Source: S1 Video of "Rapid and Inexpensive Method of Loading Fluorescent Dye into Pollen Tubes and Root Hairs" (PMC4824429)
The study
The authors test whether a small amount of diluted cell lysis solution (containing the detergent CTAB) helps the calcium dye fluo-4/AM enter pollen tubes and root hairs at room temperature, in pear, Arabidopsis and tobacco.

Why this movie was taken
It follows a dye-loaded pollen tube over time, to look at calcium and tube length in living tubes after loading. It shows a single Arabidopsis thaliana pollen tube (no genotype stated). Pollen was cultured in vitro at 25°C for 6 h; loading was with fluo-4/AM plus lysis solution for 15 min, then washing. Fluo-4 fluoresces when bound to calcium; the display is pseudo-coloured, with more intense red meaning higher calcium. One panel, Olympus IX73 inverted microscope. The related figure says images were taken every 2 min, and mentions 15 min; the file holds about 20 distinct images, so the exact interval and duration are unsure. No clock or scale bar is visible in the two frames supplied.

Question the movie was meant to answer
How do the calcium signal, especially in the apical region, and the length of the tube behave over time?

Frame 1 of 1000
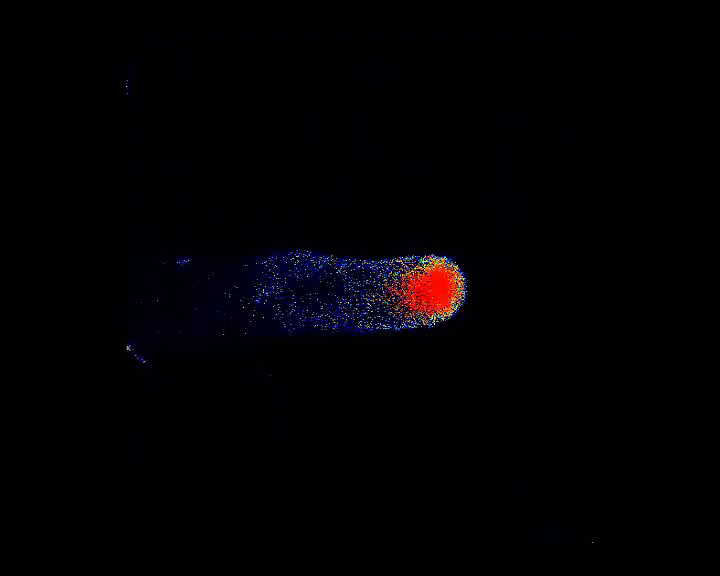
The pollen tube is a single cell built to deliver sperm, and it lengthens only at its dome. Work on growing tubes shows that calcium enters through channels in the apical plasma membrane, such as CNGC18 in Arabidopsis, while pumps and organelles remove it farther back, leaving a steep tip-high gradient. That gradient helps organise apical actin and the fusion of secretory vesicles, which add membrane and pectin to a wall soft enough for turgor to extend. To report it, fluo-4/AM must cross the membrane and be cleaved by esterases, which traps the dye in the cell; the detergent-containing lysis solution is meant to ease entry. The movie tests whether the treated tube keeps its gradient and keeps elongating.

At the start, this tube is strongly polarised: fluo-4 signal fills the rounded apex, falls off within about one tube width, and is weak and patchy along the shank. That fits a tip-focused calcium gradient in a cell with an intact outline. However, fluo-4 is not ratiometric, so dye or cytoplasm concentrated at the tip could add to the contrast, and the uniform apical core may be saturated, hiding its true peak. One frame cannot show whether the tube is growing.

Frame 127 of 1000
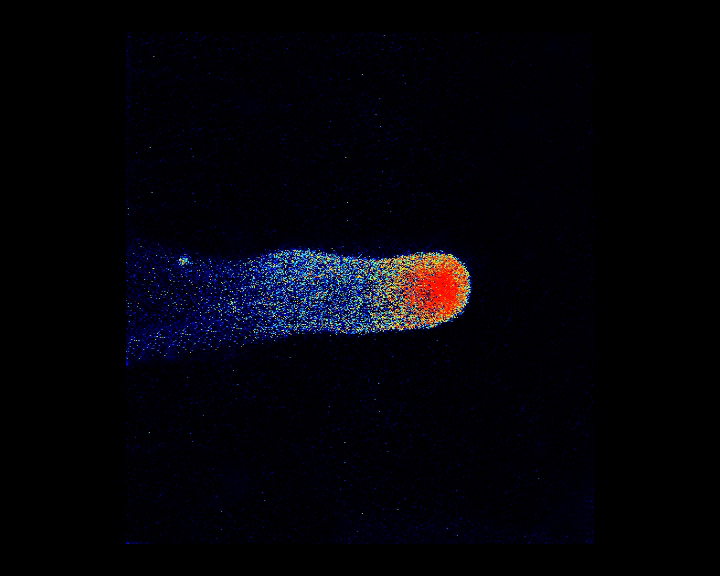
The tube keeps its polarity, but its calcium signal now looks less confined to the tip: fluo-4 rises along the whole shank and into the dome's margins, while the most intense core shrinks and sits closer to the front. If this is real, calcium may be spreading back faster than pumps and organelles clear it, or entering through a membrane made leakier by the detergent. Continued esterase cleavage of the dye could also brighten the shank without any calcium change. Because the medium outside brightens too, a shift in exposure or display scaling probably contributes, so I would not call this a calcium wave.

The dome's front lies slightly farther forward, by well under a tenth of a tube width, while the bulge in the shank stays put. That fits slow tip growth rather than drift of the whole cell, but a brighter outline could account for some of it, since the flanks also look slightly wider.

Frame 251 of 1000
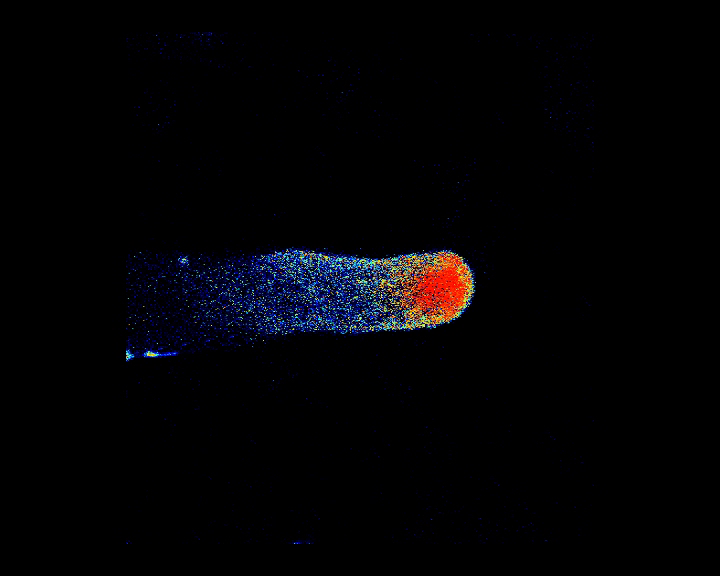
The tube's calcium signal looks more concentrated at the apex again while it keeps extending, but mainly because the shank has lost signal rather than because the apex gained much. Fluo-4 in the dome stays about as strong as before, with the clipped core reaching slightly farther through its interior, while the rear shank falls to roughly half. Calcium may therefore have been removed from the shank faster than at the tip, by pumps and organelles, with entry holding the apical level steady. The medium darkens at the same moment, however, and a change in background setting would take most from the dim shank and least from the bright dome, so a true rise in apical calcium is not shown. The fading shank weakens my earlier suggestions of steady leakage or continued dye cleavage.

Growth is now more convincing: the dome's front advances by about a twentieth of a tube width or slightly less, while the bulge and a small bright spot on the rear flank do not move forward and the shank does not widen. This fits wall and membrane being added at the tip, with calcium supporting secretion there. A bright streak appears along the far rear edge, but I cannot tell whether it is cortical cytoplasm or material outside the cell.

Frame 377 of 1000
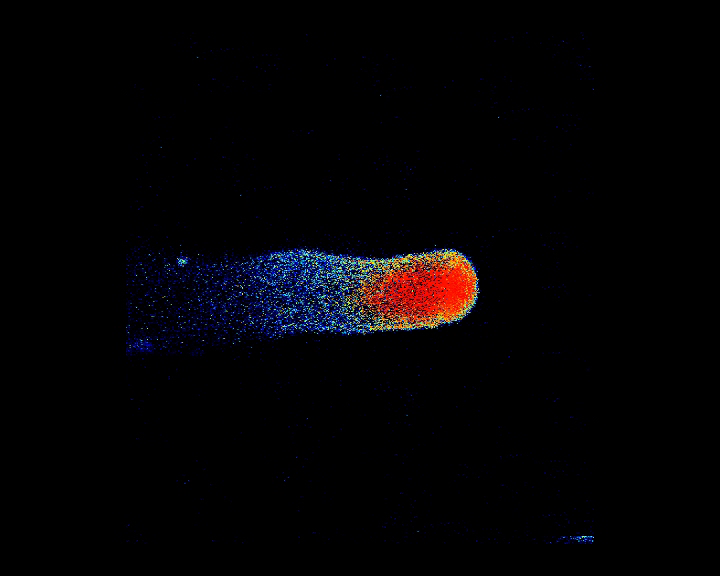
The tube's calcium signal now reaches back from the apex without losing its polarity. The intense fluo-4 region extends about half a tube width farther into the subapical shank, where it is more broken up than in the dome, while the rear shank and medium change little. That makes a uniform brightness gain unlikely, so calcium probably entered faster than pumps and organelles cleared it. The spread follows the tube's centre and leaves the flanks dimmer. In angiosperm tubes cytoplasm streams rearward along the centre, which could carry calcium or dye back, but a cylinder's thicker middle also looks brighter.

The dome advances by about another twentieth of a tube width while the rear flank spot stays in place, consistent with continued slow tip growth despite the broader gradient. The change falls between successive images, so its speed and any oscillation remain unresolved. The rear-edge streak is largely gone, with a similar one now in the medium, so it was probably not cortical cytoplasm.

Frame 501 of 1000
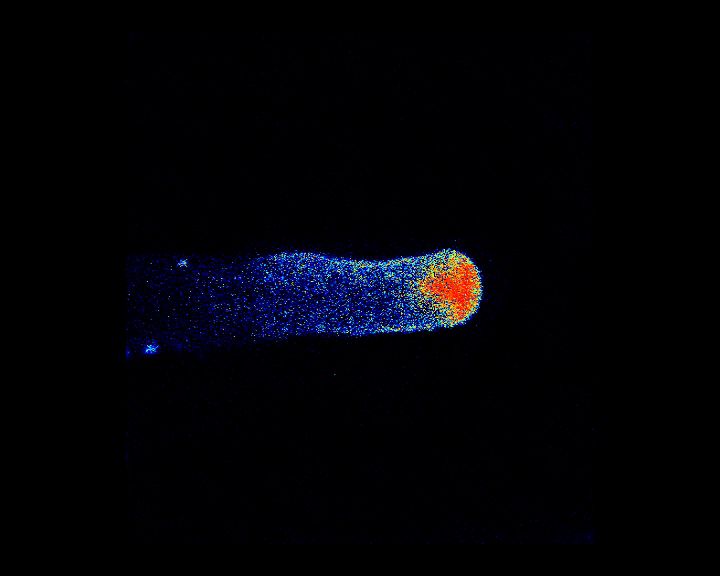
The tube has lost much of its subapical calcium signal and part of its apical signal too: the intense fluo-4 region retreats by roughly half a tube width or more, the subapical shank falls to low signal, and the dome itself dims to its weakest level so far, with far less of it saturated. The extreme rear does not fade. Removal has probably overtaken entry throughout the front of the cell, through plasma membrane pumps (ACA9 is one known in Arabidopsis pollen [PMC6032332]) and uptake into ER and vacuole, or entry itself has dropped. Such recovery argues against lasting detergent leakage. An exposure drop would also shrink the core, but would not readily spare the rear so well.

The remaining core spans the dome and tapers rearward along the axis, resembling the inverted cone of secretory vesicles in other angiosperm tubes; dye distribution could contribute. Behind it, the flanks now outshine the centre, so thickness alone cannot explain the pattern, and dye-poor organelles or a vacuole may occupy the middle.

The dome advances about another twentieth of a tube width, more than the rear flank spot shifts along the axis, so slow growth continues through this rise and fall. One cycle does not establish an oscillation.

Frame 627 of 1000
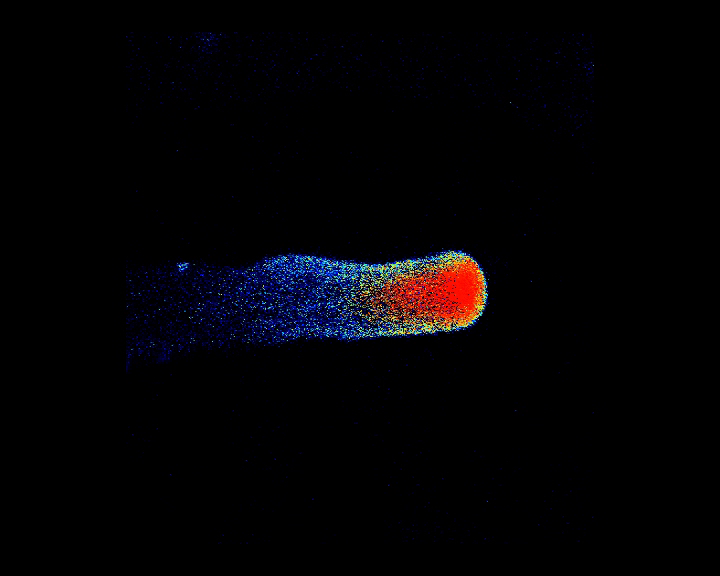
The tube has let calcium spread back from its apex a second time. Fluo-4 again saturates most of the dome's interior, and strong signal reaches roughly half a tube width farther along the subapical centre, while the rear shank does not brighten. That local rise suggests entry again exceeds removal, and its return after recovery fits reversible calcium handling better than progressive detergent damage. Dye and cytoplasm gathering near the tip could add to it. The trailing zone mixes intense and dark pixels, so its boundary is uncertain. Widely spaced samples give no oscillation period: in other Arabidopsis tubes grown in vitro, tip calcium cycles in about 17 s when growth stops and about 49 s during growth oscillations [PMC5853864], so several cycles could pass unseen between images taken minutes apart.

The dome advances by another twentieth or so of a tube width while the rear flank spot barely moves along the axis, so extension shows no obvious surge with the broader signal. If images are 2 min apart and the tube is the usual 5 µm or so wide, this is only about 0.15 µm per minute. That lies below the 0.5 µm per minute at which the same study classes tubes as non-growing, the regime in which it found large calcium spikes. Polarity persists, but growth is probably impaired, and the fluctuating signal may be of that kind.

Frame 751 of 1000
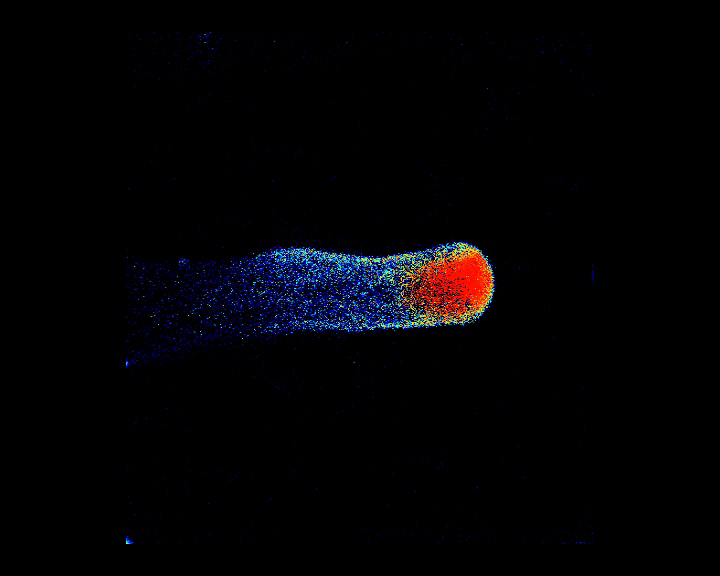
The tube is clearing calcium from its subapical shank a second time while the apex stays strongly loaded. The intense fluo-4 zone shortens by roughly a third of a tube width at its rear, yet the dome stays about as bright and the shank behind changes little, so a general drop in brightness is unlikely. Unlike the earlier retreat, this one spares the apex, so removal has probably gained mainly in the subapical region. Two spread-and-retreat cycles strengthen the case for reversible entry and removal, though sampling this sparse still cannot set a period.

The core is now lopsided, with its densest part slightly toward the flank that carries the bulge. In other pollen tubes, raising calcium on one side of the dome can steer growth that way. Here the dome remains nearly symmetric, so no turn is evident; uneven cytoplasm or dye, or tilt, could also produce the asymmetry.

The dome advances by just under a tenth of a tube width. The whole tube also shifts sideways, but neither the bulge nor the neck in front of it moves forward, so the advance is tip growth, although any speeding up is uncertain from one step this small.

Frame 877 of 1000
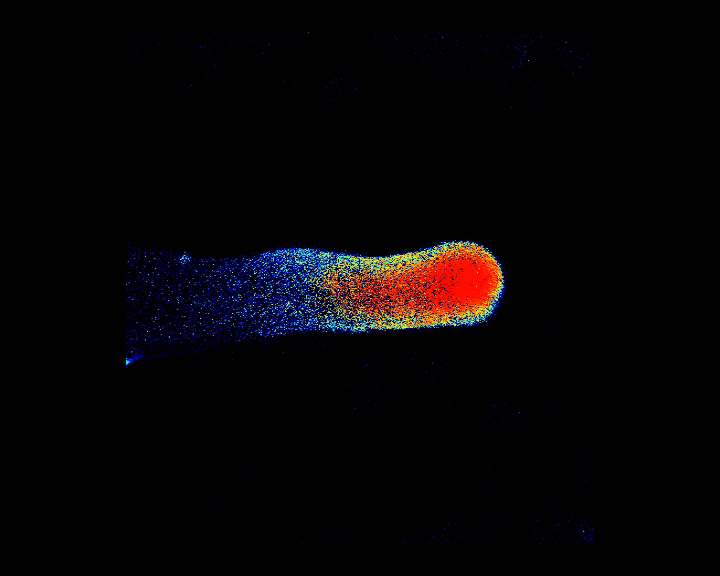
The tube lets calcium spread back from its apex a third time, and this is the largest step so far. The strong fluo-4 zone reaches about three-quarters of a tube width farther down the shank, nearly to the bulge, and the subapical flanks brighten as well as the centre. The far rear shank changes little by comparison, so entry at the front has probably outrun pumps and organelle uptake again. Streaming of dye-rich cytoplasm could contribute, and saturation hides any rise in the dome's peak.

The core is again close to the axis, and the dome has extended straight ahead. The earlier lopsidedness therefore did not redirect growth and was probably transient or optical.

The dome advances by just over a tenth of a tube width while the bulge and neck hold their places, making this the clearest step of tip growth. The newest part of the tube is also about a tenth wider than the neck behind it, so the soft apical wall is yielding a little sideways as well as forward. Elongation continues with the broad signal and may be quickening, but one larger step cannot link the two.

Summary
A pollen tube grows only at its apex. Work on other tubes shows calcium entering there while pumps and organelles remove it farther back, which keeps secretion and wall building focused at the tip. The file holds just eight distinct images of this fluo-4-loaded tube, each repeated for about 125 frames and starting at frames 1, 127, 251, 377, 501, 627, 751 and 877; at one image every 2 min they would span 14 min. The tube stays polarised in all eight. The signal fills the apex at 1; its core shrinks at 127, as shank and medium brighten together, and partly recovers by 251. It spreads into the subapical shank at 377, retreats at 501 as the dome also dims, spreads at 627, retreats at 751 with the dome still bright, and spreads farthest at 877, while the rear changes comparatively little after 251. Calcium entry and removal have probably shifted balance repeatedly, although dye and cytoplasm distribution may contribute. Meanwhile the dome advances by about half a tube width, leaving bulge, neck and rear flank spot almost in place. That is tip growth, with larger late steps. Retained polarity, reversible signal and continued growth argue against gross detergent damage.

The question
The movie answers this partly. The tube's length increases: the dome moves forward by about a twentieth of a tube width per image up to 627, then by nearly a tenth and just over a tenth. With 2 min intervals and a tube about 5 µm wide, that averages only about 0.2 µm per minute, within the range classed as non-growing in a study of other Arabidopsis tubes, where large tip calcium spikes accompanied arrest [PMC5853864]. The apical signal persists but weakens at 501, and its rearward reach fluctuates, clearest at 377, 501, 627 and 877. It is broadest at the end, yet does not rise steadily. Calcium concentration is not established, because fluo-4 is not ratiometric, the dome saturates and display contrast varies. Known Arabidopsis cycles last under a minute, so these images cannot give a period. The rate is conditional, since the movie carries no clock or scale bar. One tube without an untreated control cannot isolate the loading effect.

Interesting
First, the calcium signal spreads rearward mainly along the tube's centre while the flanks stay dimmer. Rearward central streaming could carry calcium or dye; a cylinder's thicker middle is an alternative. The pattern is clear, its cause uncertain. Confocal ratiometric imaging with YC3.6, plus an inert dye and brief actin disruption, would separate these.

Second, the dome broadens as it advances, ending about a tenth wider than the neck behind it, which keeps its width. It stays broad at 501, when the dome is dimmest, so brightening alone does not explain it. Slow extension with a yielding apical wall could make the tube swell, echoing the older bulge. Confidence is moderate. Brightfield time-lapse with pectin labelling could test this.

Third, the largest advance accompanies the broadest signal, between 751 and 877, but the next largest comes as the signal retreats at 751, so the two do not track closely. In oscillating lily tubes calcium rises after growth, as a follower [PMC5371762], so faster growth opening more channels is a fair guess. Imaging every few seconds with cross-correlation, then altering external calcium or channel activity, would test it.

